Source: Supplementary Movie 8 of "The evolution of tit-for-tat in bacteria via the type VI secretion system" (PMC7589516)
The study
The authors model how bacteria use the type VI secretion system (T6SS), a contractile needle weapon that injects toxins into neighbours, and compare with live imaging of two armed species grown together.

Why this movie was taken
To follow T6SS activity at single-cell scale in mixed cultures. Pseudomonas aeruginosa PAO1 tssB-mNeonGreen (GFP channel, green) was mixed 1:5 with T6SS+ Vibrio cholerae 2740-80 vipA-mCherry2 (mCherry channel, apparently magenta) on an agarose pad at 30 °C. TssB and VipA are T6SS sheath subunits, so the tags report sheath proteins in each species. Phase contrast is merged in grey. Several close-up examples seem to be joined one after another, each with a printed label and clock; whether the clock restarts for each is unsure. Frames were taken every 2 s, over 5 min according to the caption, though the last printed time is 441 s. Field 6.5 x 6.5 µm; scale bar 1 µm.

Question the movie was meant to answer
When and where does T6SS sheath signal change in P. aeruginosa cells next to V. cholerae, and what is its pattern over time?

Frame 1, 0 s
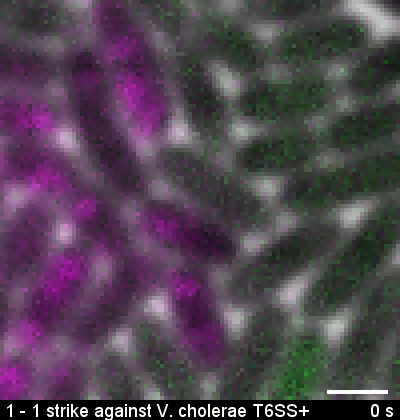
Two armed species meet here, and the P. aeruginosa along the border appear to be holding fire. Each carries a T6SS: a baseplate anchored in the envelope, an inner tube tipped with a toxin-loaded spike, and a sheath (TssB–TssC in P. aeruginosa, VipA–VipB in V. cholerae) that polymerises around the tube across the cell. Sheath contraction, known to take milliseconds, drives the tube into a neighbour; ClpV then dismantles the contracted sheath so its subunits can be reused. Tagged sheath protein therefore reads as a diffuse haze when unassembled and as a focus or rod when built.

In other work, V. cholerae 2740-80 fires constitutively without aiming, whereas P. aeruginosa assembles its weapon where it has been hit, through envelope-damage sensing by the TagQRST–PppA–PpkA pathway. The movie asks whether and where that reply appears; the printed label announces one strike.

For now, TssB is faint and diffuse in the packed P. aeruginosa rods, with no clear focus even in those touching V. cholerae. One rod near the border has more TssB throughout, probably a larger subunit pool rather than an assembled sheath. VipA is patchy within V. cholerae, consistent with assembled or contracted sheaths, though a single frame cannot show firing.

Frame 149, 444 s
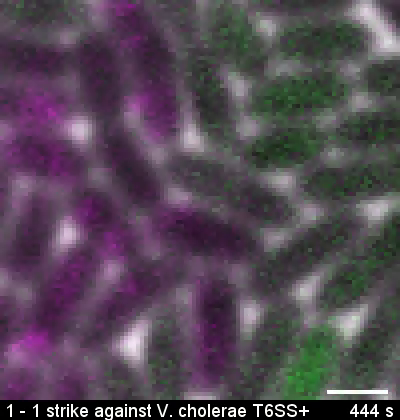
One P. aeruginosa has answered once and stood down: a single TssB focus forms in a rod lying against V. cholerae, on the flank facing that neighbour. It is just emerging at 132 s, clear at 144 and 156 s and gone by 168 s, so the visible sheath was built and lost within about half a minute, matching the one labelled strike. A compact spot could be an early or a contracted sheath; firing itself is not resolved. Such a quick, complete loss fits contraction followed by ClpV recycling TssB.

That placement and the silence of the other P. aeruginosa favour a local reply to a hit, probably through TagQRST–PppA–PpkA, but the triggering strike is not visible. VipA foci keep shifting and reforming in several V. cholerae, consistent with repeated, unprompted assembly, although their overall dimming may be bleaching.

The facing V. cholerae remains rod-shaped at 444 s, so no lysis is evident, and the attacker appears to lengthen. The TssB-rich rod stays diffuse, supporting a larger subunit pool.

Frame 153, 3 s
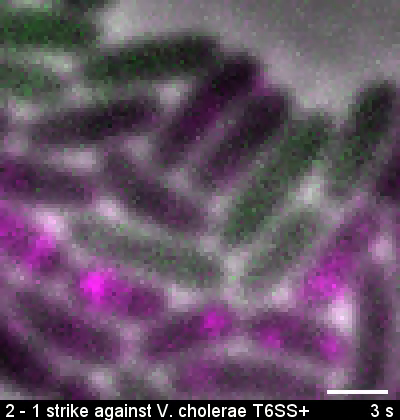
This is a second encounter between different cells, with the clock restarted, so nothing here continues the first duel. The P. aeruginosa are again unprovoked or not yet responding: TssB is diffuse and faint in every rod, with no focus even where V. cholerae lie alongside. Their T6SS subunits are therefore probably in reserve, awaiting a hit.

The V. cholerae look already armed. VipA is concentrated in compact foci in several of them, including one beside a P. aeruginosa flank, which fits constitutive sheath assembly, though extended and contracted sheaths cannot be told apart here. Other V. cholerae hold only faint, even VipA. The stronger foci in this fresh field lend some support to bleaching as the cause of the earlier dimming.

The species interleave at a colony edge, so some P. aeruginosa have V. cholerae on several sides. Two of these look paler in phase, perhaps from reduced density or focus; damage cannot be inferred yet.

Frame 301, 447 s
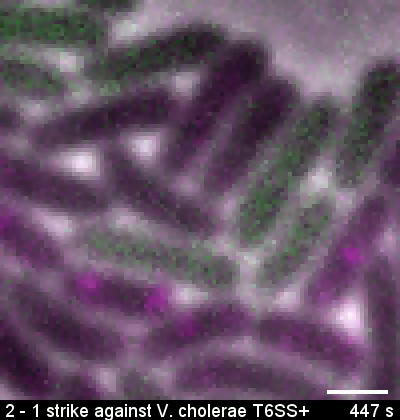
Two P. aeruginosa answer here, one on and off for much of the recording and one in a single burst. In the rod near the colony edge, a TssB focus at the end beside a V. cholerae appears already at 15 to 39 s, is lost by 63 s, returns from 87 to 231 s with fluctuating strength, then flickers back weakly near 315 and 375 s, suggesting reassembly at one site. The paler, central rod builds one strong focus, visible from 255 to about 303 s and strongest at 279 to 291 s; this single round, roughly a minute long, is probably the labelled single strike.

The central focus sits on the flank facing a V. cholerae with faint VipA, opposite the neighbour with the strongest foci. So a reply probably depends on where a hit lands rather than on the most visibly armed neighbour, although no hit is seen. That strongly labelled neighbour's VipA shifts from one end to the other, then occupies both, fitting repeated assembly in new places.

The paler P. aeruginosa keep their shape and TssB, so they have not lysed, and neither have the facing V. cholerae.

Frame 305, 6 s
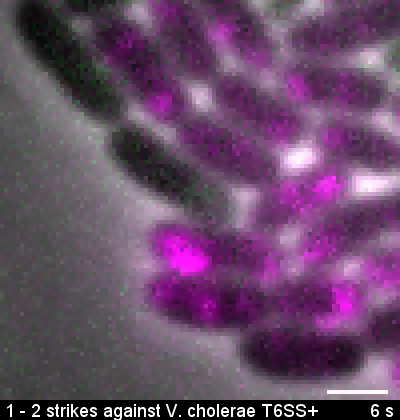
A third encounter begins among new cells, now labelled for two strikes, and the P. aeruginosa are again holding their T6SS in reserve. Two rods line the colony edge, end to end, with V. cholerae packed along their inner flanks. TssB is faint and diffuse in both, with no focus, so contact with armed neighbours is not by itself enough to trigger visible assembly at this moment.

The V. cholerae outnumber them and look heavily armed. VipA is concentrated in several cells, most intensely in one beside the inner end of the lower P. aeruginosa, while others hold it more evenly. That suggests different stages of constitutive sheath assembly and turnover, although so large a patch could include several sheaths or clustered sheath protein.

The lower P. aeruginosa is paler in phase toward that end. It may be tilted or out of focus, so injury cannot be inferred. If local hits trigger replies, two strikes could reflect repeated hits or repeated firing after one; this frame cannot distinguish them.

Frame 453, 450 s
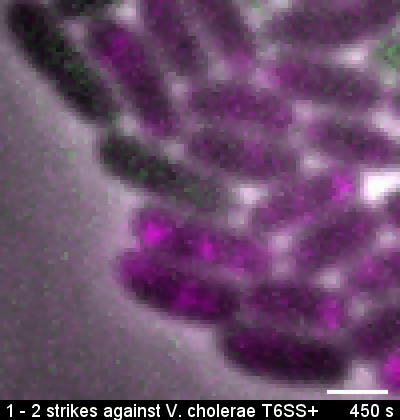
The upper P. aeruginosa replies twice from one place: a bright TssB focus sits on its inner flank, against a V. cholerae, from 114 to 138 s, fades by 162 s, then reforms at the same spot from 234 to 258 s and is gone by 270 s. Each sheath was therefore visible for about half a minute, with two minutes between peaks, and the two rounds match the two labelled strikes. Contraction, ClpV recycling and reassembly at a site that stays primed would produce this, as would a second hit at the same place; firing and any triggering hit are again unseen.

The lower P. aeruginosa keeps TssB diffuse, although its inner end lies beside the most active V. cholerae. That neighbour's large VipA patch resolves into two foci, fades to one, then brightens again at its pole by about 300 s, which fits several sheaths turning over. Being near an active weapon is evidently not enough; the hits may be missing this cell.

The V. cholerae facing the TssB focus remains intact at 450 s, so no lysis is evident. The lower P. aeruginosa becomes paler in phase, though focus drift could explain that.

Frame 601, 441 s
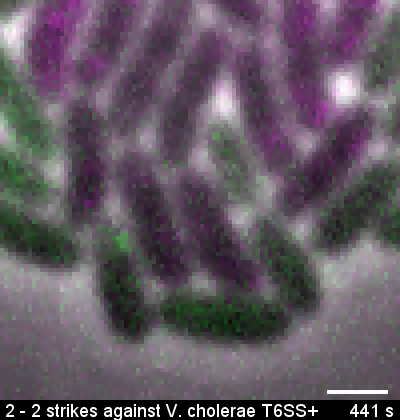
In this fourth encounter, among new cells with the clock restarted, two P. aeruginosa retaliate, and both do so more than once. The pale P. aeruginosa enclosed by V. cholerae fires first: a TssB focus appears on one flank from 153 s, peaks at 177 s and vanishes by 189 s, when a weak spot shows briefly on the opposite flank. The first site then relights from 213 to about 273 s, strongest at 237 s. Those two clear rounds probably are the labelled strikes; the brief spot could be a small second assembly or a remnant of the sheath.

The edge rod stays diffuse until about 201 s, then builds a focus near its inner pole, where V. cholerae abut it. It peaks at 237 s, while the rest of that cell darkens as TssB is drawn in. A weaker round follows from 273 to 321 s, the site is dark by 381 s, and a new focus stands at 429 to 441 s on the flank facing a V. cholerae. That fits contraction, recycling of TssB and reassembly, although renewed hits and refiring after one hit remain indistinguishable.

The pale rod's focus sits beside a neighbour with faint VipA, while the strongest VipA foci lie elsewhere and fade. The TssB-rich edge rod stays diffuse, so subunit supply alone does not trigger assembly. No lysis is evident.

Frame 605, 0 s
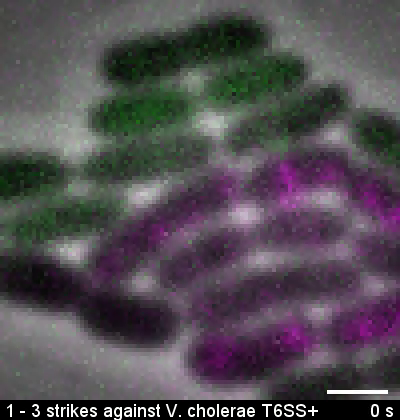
A fifth encounter opens among new cells with the clock back at zero, and the P. aeruginosa are again almost all holding fire. TssB is diffuse in nearly every rod; one front-row rod has at most a faint gathering on the flank touching a V. cholerae, too weak to call a sheath from one frame. Subunits are probably present but unassembled elsewhere. The label, "1 - 3 strikes", fits a first example of a cell that fires three times.

The species meet here along a fairly continuous front rather than interleaved. Only the front-row P. aeruginosa touch V. cholerae, while two rods with more TssB sit behind kin, probably out of reach of direct hits. If replies need a local hit, foci should appear in the front row, not in these richer cells.

VipA is uneven among the V. cholerae: concentrated in patches in a cell at the front and in others deeper in, but nearly absent from two dark edge rods, probably V. cholerae with little sheath protein. That suggests unequal expression or assembly.

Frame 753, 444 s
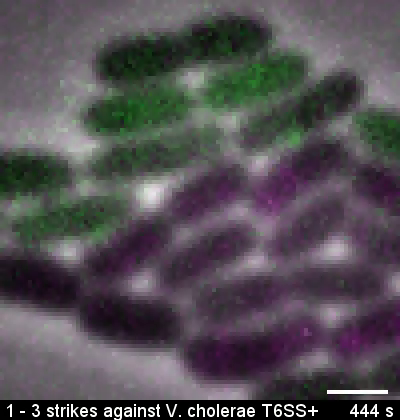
Retaliation comes from the front row, as a local-hit model predicts, and one rod now shows all three labelled strikes. This P. aeruginosa builds a bright TssB focus at its end beside V. cholerae from 288 to 324 s, loses it by 336 s, rebuilds it to a peak at 372 s, weakens, and rebuilds again at 420 s before it fades by 444 s. Its diffuse TssB falls sharply while the first focus stands, partly refills at 336 s and is nearly restored by 444 s, while TssB-rich kin hold steady. Subunits are therefore drawn into a sheath and then recycled, probably by ClpV.

A second front-row rod forms a focus on its V. cholerae-facing flank at 288 to 312 s, again at 360 to 372 s, and once more at 444 s, three weaker rounds at one site. At the far edge, a rod shows a focus between 84 and 192 s, and a nearby site lights at 24 to 48 s and 312 to 348 s. The TssB-rich rods behind kin stay diffuse, so supply alone is not the trigger; no triggering hit is seen.

The facing V. cholerae do not lyse. A long front cell separates into two by 228 s and a deeper one by 444 s, so they keep dividing as their VipA foci fade, perhaps partly by bleaching.

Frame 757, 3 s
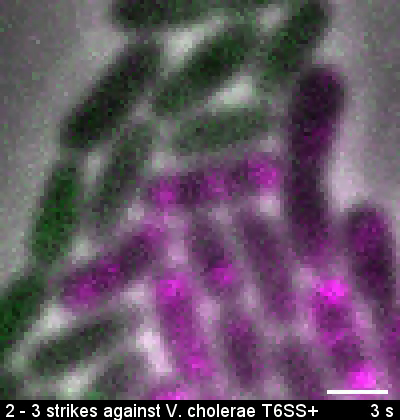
A sixth encounter starts among new cells with the clock restarted, and the P. aeruginosa again hold their T6SS in reserve. TssB is faint and diffuse in every rod, including the front-row cells lying against V. cholerae, so no sheath large enough to see has been built yet. The label "2 - 3 strikes" fits a second example of a cell firing three times.

The V. cholerae are strongly armed at the contact line. One lying along the front has VipA concentrated at both ends and near its middle, probably several sheaths or clusters of sheath protein at different stages of turnover. Another wedges between P. aeruginosa on both its flanks, so it could hit cells on either side. The brightest VipA foci sit deeper, among kin, as expected if V. cholerae assembles without aiming.

VipA is again strong in a fresh field, which supports bleaching as a contributor to the dimming within each earlier example.

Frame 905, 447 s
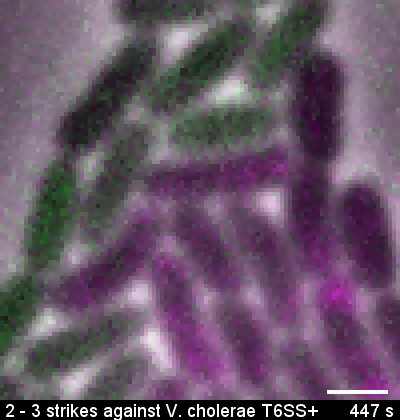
One P. aeruginosa retaliates three times, and only where it meets its neighbour. The front-row rod lying alongside the V. cholerae at the contact line gathers TssB at one end of its facing flank from 147 to 183 s, nearly loses it at 195 s, rebuilds it at 207 to 231 s, is without it until 267 s, and builds a last focus at 279 to 303 s that is gone by 315 s. Peaks at about 159, 219 and 291 s give the three labelled strikes, roughly a minute apart, as expected if ClpV recycles each contracted sheath and one site is reused.

The spatial match to a local-hit trigger is good: the focus sits opposite the V. cholerae end that held concentrated VipA from 3 to 147 s. Still, VipA was also concentrated at its other end without an answer there, and no hit is seen. P. aeruginosa flanking the wedged V. cholerae, and the TssB-rich rods, stay diffuse.

The facing V. cholerae keeps its shape while its VipA evens out, through sheath disassembly, bleaching or both; its toxins show no visible lytic effect. A constricted V. cholerae at the edge looks nearly divided.

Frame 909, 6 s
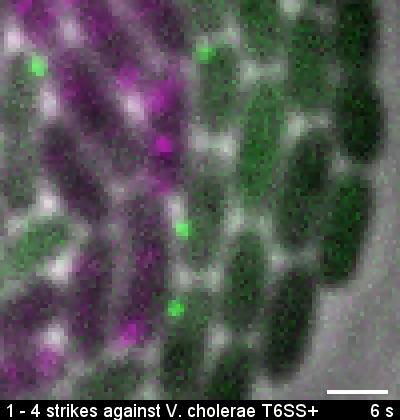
A seventh encounter, among new cells with the clock restarted, opens with retaliation already under way. Four P. aeruginosa each hold one bright, compact TssB focus at 6 s, so clock zero marks the start of recording rather than first contact. Earlier examples began with diffuse TssB.

Placement again fits a local reply: three foci lie in front-row rods, on the flank or pole toward V. cholerae, and the fourth is at the end of a pale rod among V. cholerae. P. aeruginosa shielded behind the front row stay diffuse, including one TssB-rich cell. Another TssB-rich rod beside V. cholerae also has no focus, so neither contact nor supply is enough.

VipA is concentrated in one front-line V. cholerae and at the lower end of another, near the lowest TssB focus, but the middle focus faces fainter VipA. The foci may be early or contracted sheaths. "4 strikes" probably counts one cell's firings, though four cells are active here. No hit or lysis is visible.

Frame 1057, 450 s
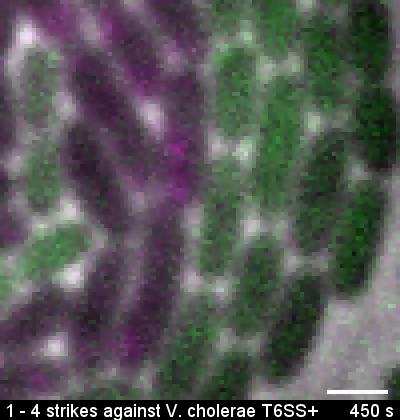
All four replying P. aeruginosa fire more than once, each from its own site, and the middle front-row rod persists longest. Its TssB focus lasts to 66 s, is almost lost at 78 s, then returns at 102 to 174 s, 198 to 246 s, 330 to 378 s and 414 to 426 s, so at least five rounds of assembly are seen before it is diffuse at 450 s. The baseplate site probably stays primed, or is hit repeatedly; no hit is seen.

The upper front-row rod lights the same pole four times, peaking near 18, 102, 174 and 222 s, which matches the label. Its diffuse TssB dips when the 102 s focus is strongest and is fuller than at the start by 450 s, as recycling predicts. The lowest rod rebuilds its focus brighter at about 78 s and loses it by 150 s, with no clear renewal although concentrated VipA persists nearby, so the adjacent signal does not set the firing rate.

The pale rod among V. cholerae rekindles its end focus near 66, 114 and 186 s, then more weakly until about 282 s. It resolves into two cells by 306 s, suggesting that a cell can keep replying, survive and divide. The V. cholerae redistribute and dim their VipA without lysing.

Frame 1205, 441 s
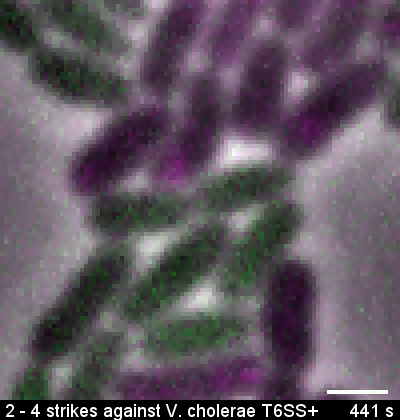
Retaliation comes and goes at one contact in this eighth encounter, whose field overlaps the sixth: the lower cells and their timing are the same, so this is a second view of that recording, with a new cell singled out. A front-row P. aeruginosa lights a small TssB focus on the end facing a V. cholerae at 21 to 45 s, 69 to 93 s, 177 to 189 s and 273 to 297 s, dark in between and silent afterwards. Four rounds at one site match the four labelled strikes, with gaps of about 50 to 110 s, long enough for recycling and reassembly of each sheath.

The V. cholerae opposite keeps VipA concentrated at the facing pole throughout, so repeated local hits are a plausible trigger, though none is seen. That VipA outlasts the last TssB focus, so nearby sheath protein alone does not sustain firing.

The focus in the rod beside the lowest V. cholerae, at 153 to 237 s and 273 to 309 s, is the reply already described in the sixth encounter, so it is not independent evidence. Other P. aeruginosa stay diffuse. VipA gathers anew in an edge V. cholerae by 369 s, so its assembly continues despite general dimming. No lysis is evident.

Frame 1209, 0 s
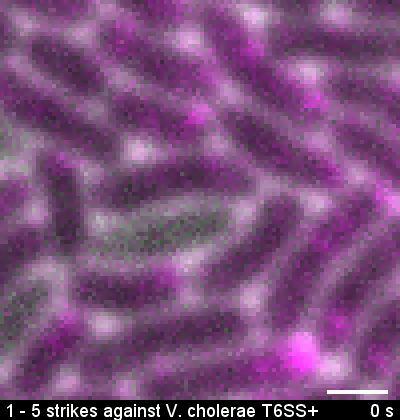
A ninth encounter begins among new cells with the clock restarted, and it shows the most heavily surrounded P. aeruginosa so far. One rod lies enclosed by V. cholerae, with no kin touching it in view, so hits could come from nearly every side. Its TssB is nonetheless faint and diffuse, with no focus, so its sheath subunits are probably unassembled, and being surrounded has not visibly triggered a reply at this moment. The label suggests it will fire five times. If each reply follows a local hit, foci could appear at several places around this cell; a single recurring site would favour one primed baseplate.

The most intense VipA patch lies among V. cholerae, away from this rod, as unaimed assembly allows. A smaller concentration sits in a neighbour's pole close to the rod's flank. The rod is pale in phase, especially toward one end, but tilt or focus could explain that; it has not lysed.

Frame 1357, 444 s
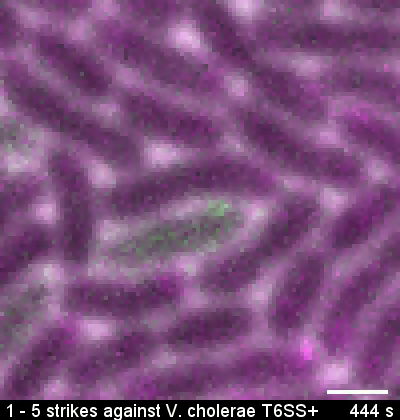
The surrounded P. aeruginosa fires back five times from one place, not all round. A TssB focus near one end, on the flank facing a V. cholerae, peaks at about 24, 72, 132 and 228 s, is absent for more than two minutes, and is brightest of all at 396 s; it vanishes at 420 s and a sixth gathering is starting at 432 to 444 s. Five completed rounds of assembly and recycling match the label. The first two run together, while the later gaps lengthen from about one minute to nearly three, so the site can stay ready, or be hit again, after a long pause.

With attackers on every side, the single recurring site favours a baseplate that stays primed, although repeated hits there could look the same. The facing V. cholerae holds only faint, even VipA, while the neighbour with VipA concentrated near the opposite flank draws no visible reply.

The P. aeruginosa keeps its shape, so it has not lysed, and neither has its target. Two nearby V. cholerae each resolve into two cells, so growth continues as the brightest VipA patch shrinks, through turnover, bleaching or both.

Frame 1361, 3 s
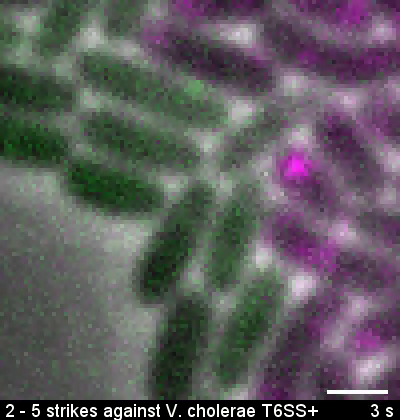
A tenth encounter opens among new cells with the clock restarted, and one P. aeruginosa may already be replying. A long front-row rod has a weak, compact gathering of TssB on the flank pressed against a V. cholerae, fitting an early, small or disassembling sheath. Elsewhere TssB is diffuse. As in the seventh example, recording probably began after contact and perhaps after the first hits.

The most intense VipA focus lies elsewhere, at the end of a V. cholerae pointing toward a small, pale P. aeruginosa and its front-row neighbour, neither of which has a focus. The V. cholerae facing the TssB spot has only faint VipA there, with more at its far end. So visible sheath protein again does not predict who replies, although an earlier hit could have been missed.

The species meet along a front, and the TssB-rich rods at the colony edge sit largely behind kin without foci. If one primed site delivers the five labelled strikes, TssB should return to the same flank.

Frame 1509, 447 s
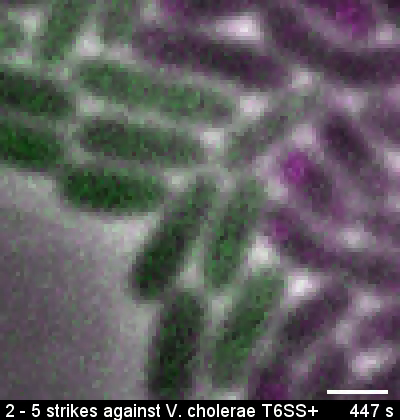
Two front-row P. aeruginosa fire back repeatedly, each from one place, as a single primed site predicts. The long rod's weak TssB focus at 3 s fades by 27 s, then the same flank, against the same V. cholerae, lights at about 51, 87, 147, 291 to 303 and 363 to 375 s before dispersing. Those five rounds match the label; the two weakest, at 87 and 363 to 375 s, are small sheaths. The return to one flank supports reading the 3 s spot as a real sheath, and repeated hits at that spot remain possible.

Another front-row P. aeruginosa gives the brightest reply here: a focus on its V. cholerae-facing flank from 27 to 75 s, strongest at 51 s, lost at 87 s and rebuilt at 99 to 123 s, then silence to the end. Two rounds followed by a long stop suggest that its provocation ended or its site was switched off.

The strongest VipA focus stays at one pole and dims steadily, which suggests a long-lived cluster, partly bleaching, more than repeated firing; the pale P. aeruginosa beside it never visibly replies. The repeatedly targeted V. cholerae stays intact and appears to lengthen.

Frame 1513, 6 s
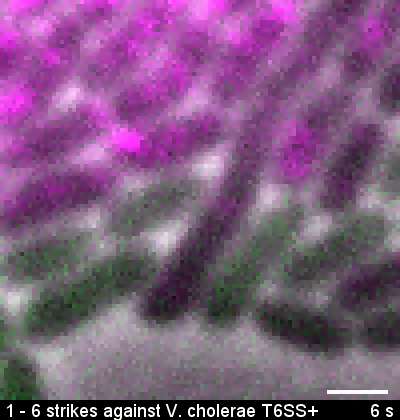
An eleventh encounter opens among new cells with the clock restarted, and the P. aeruginosa are holding their T6SS in reserve. TssB is faint and diffuse in every rod, with no clear focus, although nearly all of them touch V. cholerae. Contact alone again brings no visible reply at this moment.

The P. aeruginosa form only a thin fringe at the colony edge, with a dense V. cholerae mass behind them. A long V. cholerae, or two end to end, runs through that fringe and could hit P. aeruginosa on both flanks, but its VipA is low and fairly even. The strongest nearby VipA focus sits at the end of another V. cholerae, close to a small, pale P. aeruginosa at the front, which makes that cell a plausible early target. VipA is also intense deeper in the mass, though overlapping or out-of-focus cells may inflate it.

If one primed site delivers the six labelled strikes, TssB should keep returning to one flank. No hit or lysis is visible yet.

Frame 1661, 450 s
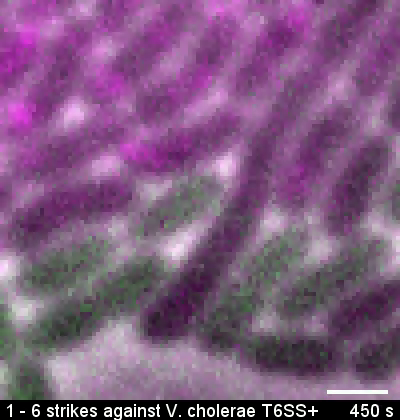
The small, pale P. aeruginosa fires back repeatedly from one pole, the pattern a single primed site predicts. Its TssB focus appears at 54 s and peaks at about 78, 114, 234, 282 and 366 s, fading between peaks but not always vanishing, and is gone by 450 s, always at the end abutting the long V. cholerae. Five rounds of assembly, contraction and ClpV recycling can be separated; the sixth labelled strike may lie within one of the longer, fluctuating foci. Successive peaks are as little as 36 s apart, so a new sheath can be rising before the last remnant has gone. Repeated hits at that pole remain possible.

I flagged this cell as a likely target because of the strong VipA focus nearby, but it replies at its other end, against a V. cholerae whose VipA stays low and even. Either a missed hit from that neighbour primed the site, or visible sheath protein is a poor guide to who fired.

Other P. aeruginosa touching the same long V. cholerae keep TssB diffuse, so the reply stays confined to one contact. The facing V. cholerae remains intact at 450 s, with no visible lysis.

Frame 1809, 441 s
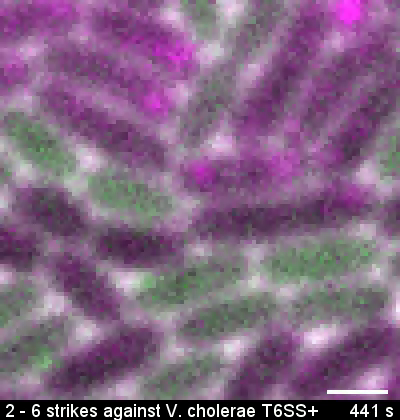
One P. aeruginosa changes its point of attack in this twelfth encounter, among new cells with the clock restarted. The central rod first fires from the pole beside a long V. cholerae, with TssB peaks at about 45, 81, 165 and 249 s. That focus is lost by 285 s, and by 309 to 321 s another stands at the opposite pole, renewed at 357 s and lasting until about 417 s. Four rounds at one pole and two at the other match the six labelled strikes, and the switch takes well under a minute. Its weapon is therefore not tied to one primed baseplate. A new hit at the second pole is a plausible cause, though none is seen; in other work, P. aeruginosa also repeats assemblies at one site before moving, and needs the phosphatase PppA to reposition (PMC6657622).

The pale P. aeruginosa among V. cholerae instead reuses one tip. Its TssB is already strong there at 9 s, almost gone at 141 s, and peaks again near 165, 213, 309 and 393 s before disappearing by 441 s. The V. cholerae abutting that tip keeps shifting its VipA foci, so repeated hits could sustain these replies.

Three more rods answer: two at the margins of the view hold foci from 9 to 57 s, one of them again at 141 to 165 s, and a third, against V. cholerae, at 309 to 321 s and 381 to 441 s. A V. cholerae near the central rod's second site resolves into two by 297 s, and no lysis is evident.

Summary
Two bacterial species exchange T6SS attacks, with different firing rules. V. cholerae keeps VipA in patches that shift and reform without clear aim, consistent with constitutive assembly; in the companion movie with T6SS-negative V. cholerae (Δhcp1 Δhcp2) VipA is essentially even, so the patches here report sheaths. P. aeruginosa mostly holds TssB diffuse, in reserve, then builds a compact sheath where it touches V. cholerae. Contraction and ClpV recycling, known from other work, would explain the loss of each focus. In the fifth encounter a rod's diffuse TssB drops while its focus stands and refills afterwards.

The clock restarts in each of twelve close-ups of about 450 s; the sixth and eighth overlap and show the same recording. Sampled every 12 s, the foci largely reproduce the labelled strikes: one at 144 to 156 s in the first, two at 126 and 246 s in the third, three at 159, 219 and 291 s in the sixth, four in the eighth, five at 24, 72, 132, 228 and 396 s in the ninth. The eleventh shows five of six. In the twelfth, one rod fires four times at one pole, then twice at the other from about 309 s. P. aeruginosa survive, at least one apparently dividing, and facing V. cholerae show no visible lysis.

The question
TssB signal changes mainly in P. aeruginosa touching V. cholerae, as one compact focus on the facing flank or pole. A focus usually lasts about half a minute to a minute and returns to the same site, with peaks 36 to 168 s apart and typically a little over a minute. These times follow the printed clock, which advances 3 s per frame; the caption's 2 s would shorten them by a third. Many P. aeruginosa in contact stay diffuse, so contact alone is insufficient.

The movie answers where and when clearly, though contraction itself is unresolved. The cause is not shown here: no incoming hit is visible and nearby VipA predicts replies poorly. The companion movies supply the missing control: bright TssB foci average about three and six per frame in the two T6SS-positive overviews and none at the same threshold with T6SS-negative V. cholerae. An active T6SS in the neighbour is therefore needed for most replies, but which hit triggers which focus stays open. In other work, P. aeruginosa can also provoke each other through their H2-T6SS (PMC11323562).

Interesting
1. Site memory: recurring foci suggest a baseplate or sensor that stays primed, but the pole switch in the twelfth encounter shows it is not fixed. In other work, several TssB rounds also occur at one site, and PppA is needed to reposition the baseplate protein TssK (PMC6657622). Confidence is moderate, since repeated hits could mimic memory. Removing the attacker after one reply, while following TssK with TssB, would separate these.

2. Pale repliers: several P. aeruginosa among V. cholerae that reply look pale in phase, in the second, fourth, seventh, ninth, eleventh and twelfth encounters. Envelope damage could lower their density, but tilt or focus could too, and some pale cells never reply, so confidence is low. A membrane-permeability dye and focal stacks would test it.

3. Surviving targets: V. cholerae facing up to six foci stay intact, and some neighbours divide. Toxins may act slowly, arrest growth without lysis, or miss. One T6SS-positive overview already contains swollen, rounded, VipA-filled bodies, probably dying V. cholerae, not seen in the T6SS-negative fields, so delayed killing is plausible. P. aeruginosa surviving hits is less surprising: even without its H1-T6SS it withstands V. cholerae 2740-80 well (PMC12663445). Longer imaging of repeatedly struck V. cholerae, with P. aeruginosa lacking individual effectors, would show whether and how these cells die.

